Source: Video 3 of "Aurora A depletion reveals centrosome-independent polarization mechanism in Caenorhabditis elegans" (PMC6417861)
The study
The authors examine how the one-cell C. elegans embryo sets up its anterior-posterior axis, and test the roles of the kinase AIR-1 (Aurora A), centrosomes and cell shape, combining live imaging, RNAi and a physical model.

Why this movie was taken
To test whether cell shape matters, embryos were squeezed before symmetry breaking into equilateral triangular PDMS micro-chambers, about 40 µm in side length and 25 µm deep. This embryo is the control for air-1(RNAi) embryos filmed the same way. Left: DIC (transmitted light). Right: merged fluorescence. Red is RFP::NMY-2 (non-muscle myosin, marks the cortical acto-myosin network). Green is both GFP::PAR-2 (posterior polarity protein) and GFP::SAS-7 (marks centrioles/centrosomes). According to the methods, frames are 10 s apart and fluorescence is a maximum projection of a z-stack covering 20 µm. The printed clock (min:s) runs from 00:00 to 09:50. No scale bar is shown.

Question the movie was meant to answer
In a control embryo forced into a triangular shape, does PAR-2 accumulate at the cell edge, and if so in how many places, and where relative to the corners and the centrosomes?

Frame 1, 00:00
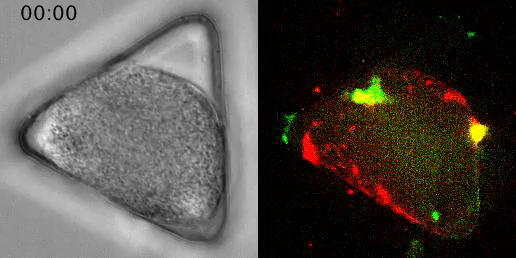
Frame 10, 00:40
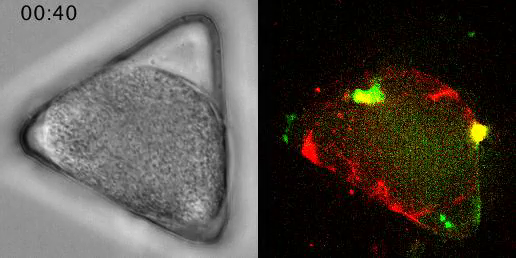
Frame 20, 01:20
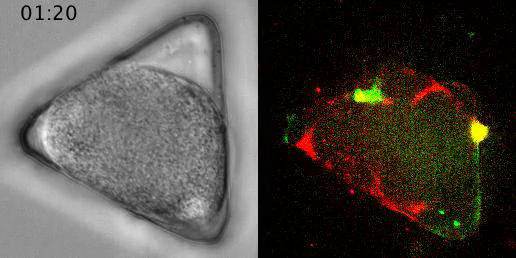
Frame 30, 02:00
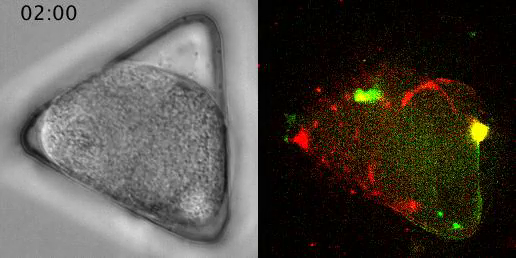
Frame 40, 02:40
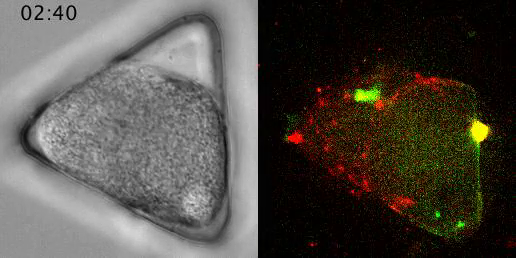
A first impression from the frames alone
The first PAR-2 does not appear on the membrane nearest the centrosomes in projection. Seen: at 00:00 the SAS-7 spot lies only about 2-3 µm from the long side, where dense NMY-2 reaches almost to it. The faint early PAR-2 line is on the adjacent edge, roughly 7-9 µm away (scaled from the 40 µm chamber side), and is strongest there through 01:20. PAR-2 becomes clear on the long side only after 02:30, as NMY-2 leaves. The notes call this loading 'beside the centrosomes' without comparing the two distances. Established: centrosome proximity biases symmetry breaking, and aster microtubules and AIR-1 are candidate local cues. Inference: existing myosin or anterior PARs on the long side may veto loading despite proximity, so the domain starts on the nearest permissive cortex. Alternatively, PAR-2 began on this edge before the centrosomes shifted, perhaps near the dual-signal body at its upper end. Depth is hidden by the projection and could reverse the ranking.

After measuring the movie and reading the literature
First PAR-2 patch appears away from the centrosomes
In the one control worm egg filmed squeezed into a triangle, the first visible patch of the rear-end protein PAR-2 formed about 6-8 µm from the centrosomes, while the edge only about 2 µm from them followed about 30-40 s later; why is untested.

This rests on one embryo. What decides its cause is missing: frames before 00:00, the unprojected stack, an anterior-PAR label, other triangular controls. One test I could run went against my own reading, and the unconfined control does not show the effect.

What is seen: at 00:00 the SAS-7 spots lie about 2.2 µm from the long side and 6-8 µm from a patch on the adjacent right edge. The patch brightens first, above noise at 20 s; the nearest long-side cortex follows at 50-60 s. Measured on the side away from SAS-7 glow, the lag is still 30-40 s. Projection only shortens distances, so the centrosomes were truly several micrometres from the patch, though the long side could be farther than it looks.

Two parts of the first account are corrected. The long side does not wait until 02:30; only the stretch under dense myosin loads late, at 100-190 s. And the nearest cortex lies just beside the dense band, with slightly more NMY-2 than the patch. A myosin veto fits the later advance better than the first delay.

The patch lies near the middle of a myosin-poor zone that already exists at 00:00, though a saturated body hides part of it. My inference, about 40%, is that symmetry broke before filming and PAR-2 first showed where clearing was established. If the centrosomes had started at the right edge and left, they might be moving away from it. Instead one moves about 3 µm towards the patch and the pronucleus hardly shifts. Where they were earlier is unknown. Optical geometry, about 30%, is close behind: membrane flat against a wall looks brighter than tilted membrane. Against it, half-rise times differ and the patch later becomes dimmer than the long side, but the patch had already begun before filming, which weakens the first point.

In the unconfined control PAR-2 begins in the sector facing the centrosomes. The paper reports one domain near the centrioles, plots future-domain distances below about 4 µm for 11 triangular controls, and shows unconfined domains starting off-axis and correcting. This embryo fits by its final domain, not by its first visible patch. Others describe symmetry breaking at the closest cortex, movement to a pole after lateral starts, and separate initial and later steps.

The order of loading is real and I did not find it reported, but it is probably a late-start view of known behaviour or partly optical. Earlier filming with full stacks, over many triangular controls, would decide.

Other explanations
1) Optical geometry, about 30%: membrane flat against the right wall is brighter in projection than the tilted long side (double line) and rounded corner, so equal loading crosses detection earlier. FOR: the corner lags most and stays at about 25-30. AGAINST: normalised half-rise also differs (20-30 against 60 s), though that is weakened because the patch had begun before 00:00; and the patch later becomes dimmer than the long side. The z-stack would be needed.
2) First reader's myosin or anterior-PAR veto, about 18%. FOR: the rest of the long side loads in sequence as NMY-2 leaves, and the nearest cortex has slightly more NMY-2 than the patch. AGAINST: it is far below the dense band yet still lags. Anterior PARs unlabelled.
3) A non-centrosomal cue (pronucleus, wall contact, yellow body), about 9%. FOR: the male pronucleus lies beside the patch. AGAINST: no independent test; the corner itself loads late.
4) Noise, SAS-7 glow or the static line, about 3%. AGAINST: glow-safe window and resampling.

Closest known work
Nearest opened paper: PMC13630317 (by passages), which shows lateral symmetry breaking, then centrosomes and smooth cortex moving to the nearest pole ('axis convergence') in an NMY-2; GFP::PAR-2; GFP::SAS-7 strain. Unconfined; no comparison of first PAR-2 with nearest cortex.
PMC6417861 (source, opened): centrosomes near future domain; off-axis correction. No order of loading in confined controls.
PMC7848089 (by passages): reports Bienkowska & Cowan 2012, symmetry breaks at the cortex closest to the centrosomes, and distant centrosomes can also do it. I could not open the 2012 paper.
PMC3510043 (by passages): cites 0-4 µm centrosome-cortex distance at initiation and separates initial signal from later establishment.
PMC6985163 (by passages): PAR axis and geometry theory; no triangular embryo experiment found.
LEFT AS NEW: in one confined control, the first detectable PAR-2 is not on the cortex nearest the centrosomes at that time, and that patch later fades.

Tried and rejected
SAS-7 glow as the cause of the order: rejected. Depth making the patch nearer: rejected for distance to the patch outline by geometry. Patch fading from bleaching alone: cytosol falls only 52 to 39 over the movie while the long side rises. Patch fading from a moving outline: rejected with a wider window. Pronucleus or centrosomes seen leaving the right edge: looked for, not found; motion is opposite. Repeated frames (each time point shown 2-3 times) removed. A first attempt at the pronucleus measurement failed with a script error and was redone.

